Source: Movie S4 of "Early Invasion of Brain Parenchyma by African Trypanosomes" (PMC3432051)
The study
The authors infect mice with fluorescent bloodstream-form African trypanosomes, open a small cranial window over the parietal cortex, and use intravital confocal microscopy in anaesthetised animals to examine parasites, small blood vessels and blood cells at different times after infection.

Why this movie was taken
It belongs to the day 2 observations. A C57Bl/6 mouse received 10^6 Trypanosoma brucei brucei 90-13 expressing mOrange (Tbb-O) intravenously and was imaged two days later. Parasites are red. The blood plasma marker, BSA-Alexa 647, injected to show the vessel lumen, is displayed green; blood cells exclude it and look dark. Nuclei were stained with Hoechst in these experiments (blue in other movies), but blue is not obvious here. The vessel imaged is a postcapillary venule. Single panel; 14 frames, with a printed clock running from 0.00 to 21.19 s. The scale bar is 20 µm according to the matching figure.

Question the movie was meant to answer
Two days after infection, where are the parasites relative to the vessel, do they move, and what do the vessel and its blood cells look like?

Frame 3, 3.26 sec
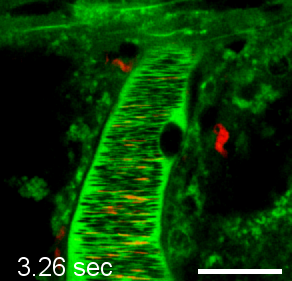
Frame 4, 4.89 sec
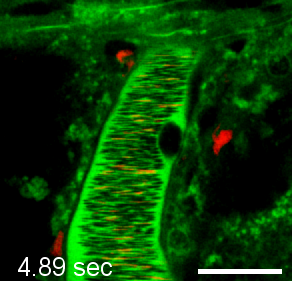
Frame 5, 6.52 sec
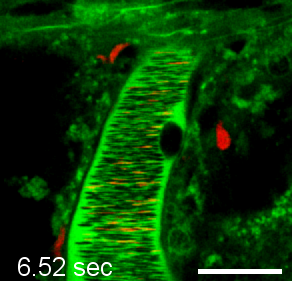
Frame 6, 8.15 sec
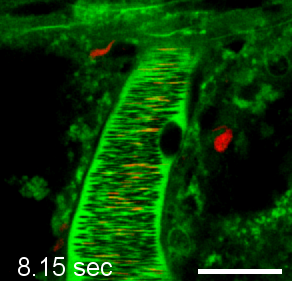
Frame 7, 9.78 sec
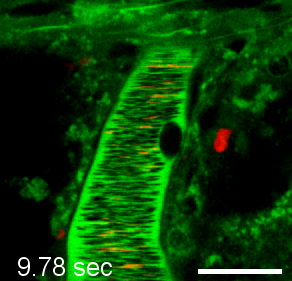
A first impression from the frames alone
A dark perivascular compartment changes shape while a trypanosome presses in or around it, but a similar space across the vessel does not. Seen: the space is small and roughly round at 3.26 s, broader at 4.89 s with the parasite hooked into it, and intermediate at 8.15 s. It stays a fairly constant oval once the parasite is mostly gone (9.78 s, 16.30-21.19 s). The angular dark space on the other side of the venule at a similar level keeps its outline, as do the fibres above. This internal comparison weakens a global focus change. Inference: flagellar force may deform a soft fluid channel or a marker-excluding host cell. Part of the change is simply the parasite covering the margin.

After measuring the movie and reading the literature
Trypanosome may dent soft tissue beside venule
In a living mouse brain, the outline of one dark pocket a few micrometres wide beside a small vein changes markedly within two seconds while one wriggling trypanosome lies against it, and is steady after the parasite has gone, while a similar pocket across the vein never changes; that the parasite causes the change by pushing is likely but untested.

The cause cannot be tested in this movie: that would need depth stacks, faster imaging, a cell label and repeated or immotile contacts. What follows is one compartment, one parasite and one clean frame-to-frame step.

Two days after infection, plasma marker has leaked around this venule and outlines structures that exclude it. One is a dark oval about 6.7 x 3.8 µm beside the top of the vessel, with a trypanosome swimming next to it.

The first reader's observation holds, with a correction. Between 3.26 and 4.89 s, a patch in the oval's upper left goes from filled (green 47, red 0) to black (green 5), and darkness extends into tissue that is green in the 13 other frames (16 against 37-50). The left boundary moves 3.5 µm. The frame-4 darkening is the largest of 132 parasite-free changes outside the lumen. With the parasite leaving, the boundary varies by only 0.07 µm over the last four frames. The angular space across the vein is steady in 14 of 14 frames. The correction: at 3.26 s the dark area is not smaller in total, because a second lobe joins the round one (321 px, as when settled).

Ordinary causes fit poorly. The field moves less than 0.4 px, no compression block is repeated, and vein pulsation, visible elsewhere, has the wrong pattern. Parasite overlap explains part of frames 1, 2 and 5, not 3 and 4.

In frame 4 the parasite hooks into the lower edge and the oval extends away from it; its pixels carry marker, suggesting it lies against the oval, not inside. Pushing is thus the likeliest cause, but inferred.

Several measurements weaken it. The parasite touches the margin in frames 6 and 9 with little change. Frame 11 shows a small change without contact. The extra lobe in frame 3 lies between two red pieces and could be the parasite's own shadow. The near/far test is positive for 2 of 3 parasites. No other movie gives a traceable repeat: S5 is confounded, S1 and S6 lack leaked marker. Identity is unknown, because blue is zero.

Figure 5A shows essentially the 3.26 s state, and the passages read do not describe the change. The nearest paper opened reports swarms moving tissue in the tsetse gut; single trypanosomes in blood displaced red cells without deforming them. What is left as new is a single parasite doing so in living brain: plausible, seen once.

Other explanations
1. Parasite merely covers the margin. Contributes in frames 1, 2, 5; cannot explain patches A and B in frames 3-4, where red is 0-6, apart from red up to 18 in patch B of frame 3. As the full account: 5%.

2. Local shift in depth not caused by the parasite. A whole-field shift is excluded by steady puncta, opposite space and registration. A local one cannot be tested in one plane: 8%. If the parasite causes it, it is still mechanical displacement.

3. Vessel pulsation. Real elsewhere: (179,133) reads 8, 26, 9, 26, 9, 14.... Patch B darkens in frame 4 only, not in the other even frames; frame 2 shares its phase but shows filling (34 px outside the red halo). 3%.

4. Codec fault. No repeated 8 x 8 block in 13 transitions and equal blockiness. 2%.

5. Active change by the host cell. Would be very fast; cannot be excluded without a label: 6%.

6. Part of the parasite out of focus, or an unlabelled body, shadows the marker. Strongest for the extra dark lobe in frame 3, which lies between two red pieces of the parasite. Weaker for frame 4, where red is 0-6 on the darkened patches, and it cannot explain the filling of patch A in frame 3. 11%.

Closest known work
Nearest: PMC5570225 (passages opened). Dense T. brucei swarms in the tsetse gut 'move a part of the tissue' and generate 'tissue deforming force'. Same: the parasite moves host tissue. Differs: insect, collective. Left as new: one parasite, living mammalian brain, one compartment, if the causal reading is right.

PMC3499580 (passages opened): flagellum at least 5 pN and below 100 pN; red cells displaced 'but not deformed'. This speaks partly against easy deformation of a host cell; displacement of it fits.

PMC4180810 (passages opened): flagellar-tip force above 3.75 pN; says an earlier paper (Rodriguez 2009, not opened) analysed deformation of red cells by the flagellum and estimated far larger force. In vitro.

PMC6759355 (passages opened): zebrafish, T. carassii; tissue compactness sets swimming mode, fin basement membrane described as not deformable. No host compartment deformation in those passages.

PMC4400075 (passages opened): mouse dura; one trypanosome constrained by collagen. Deformation of tissue not mentioned in those passages.

PMC10667367 (passages opened): artificial skin; nothing on parasites deforming it in those passages.

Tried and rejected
Bleed of red into green: parasite in dark parenchyma reads 10-17 green. Drift: at most 0.35 px. Stale compression blocks: none. Pulsation: present elsewhere, wrong pattern here. Hoechst identity: blue 0. Adherent leukocyte as edge control: numbers unusable because of passing blood cells. Near/far test: positive for 2 of 3 parasites, partly driven by out-of-focus parasite. Area against parasite position: not computed as a correlation, since overlap leaves too few clean frames. A claim that the compartment is sealed was dropped: its left half is greyer later (11-23) than in frame 4 (5).

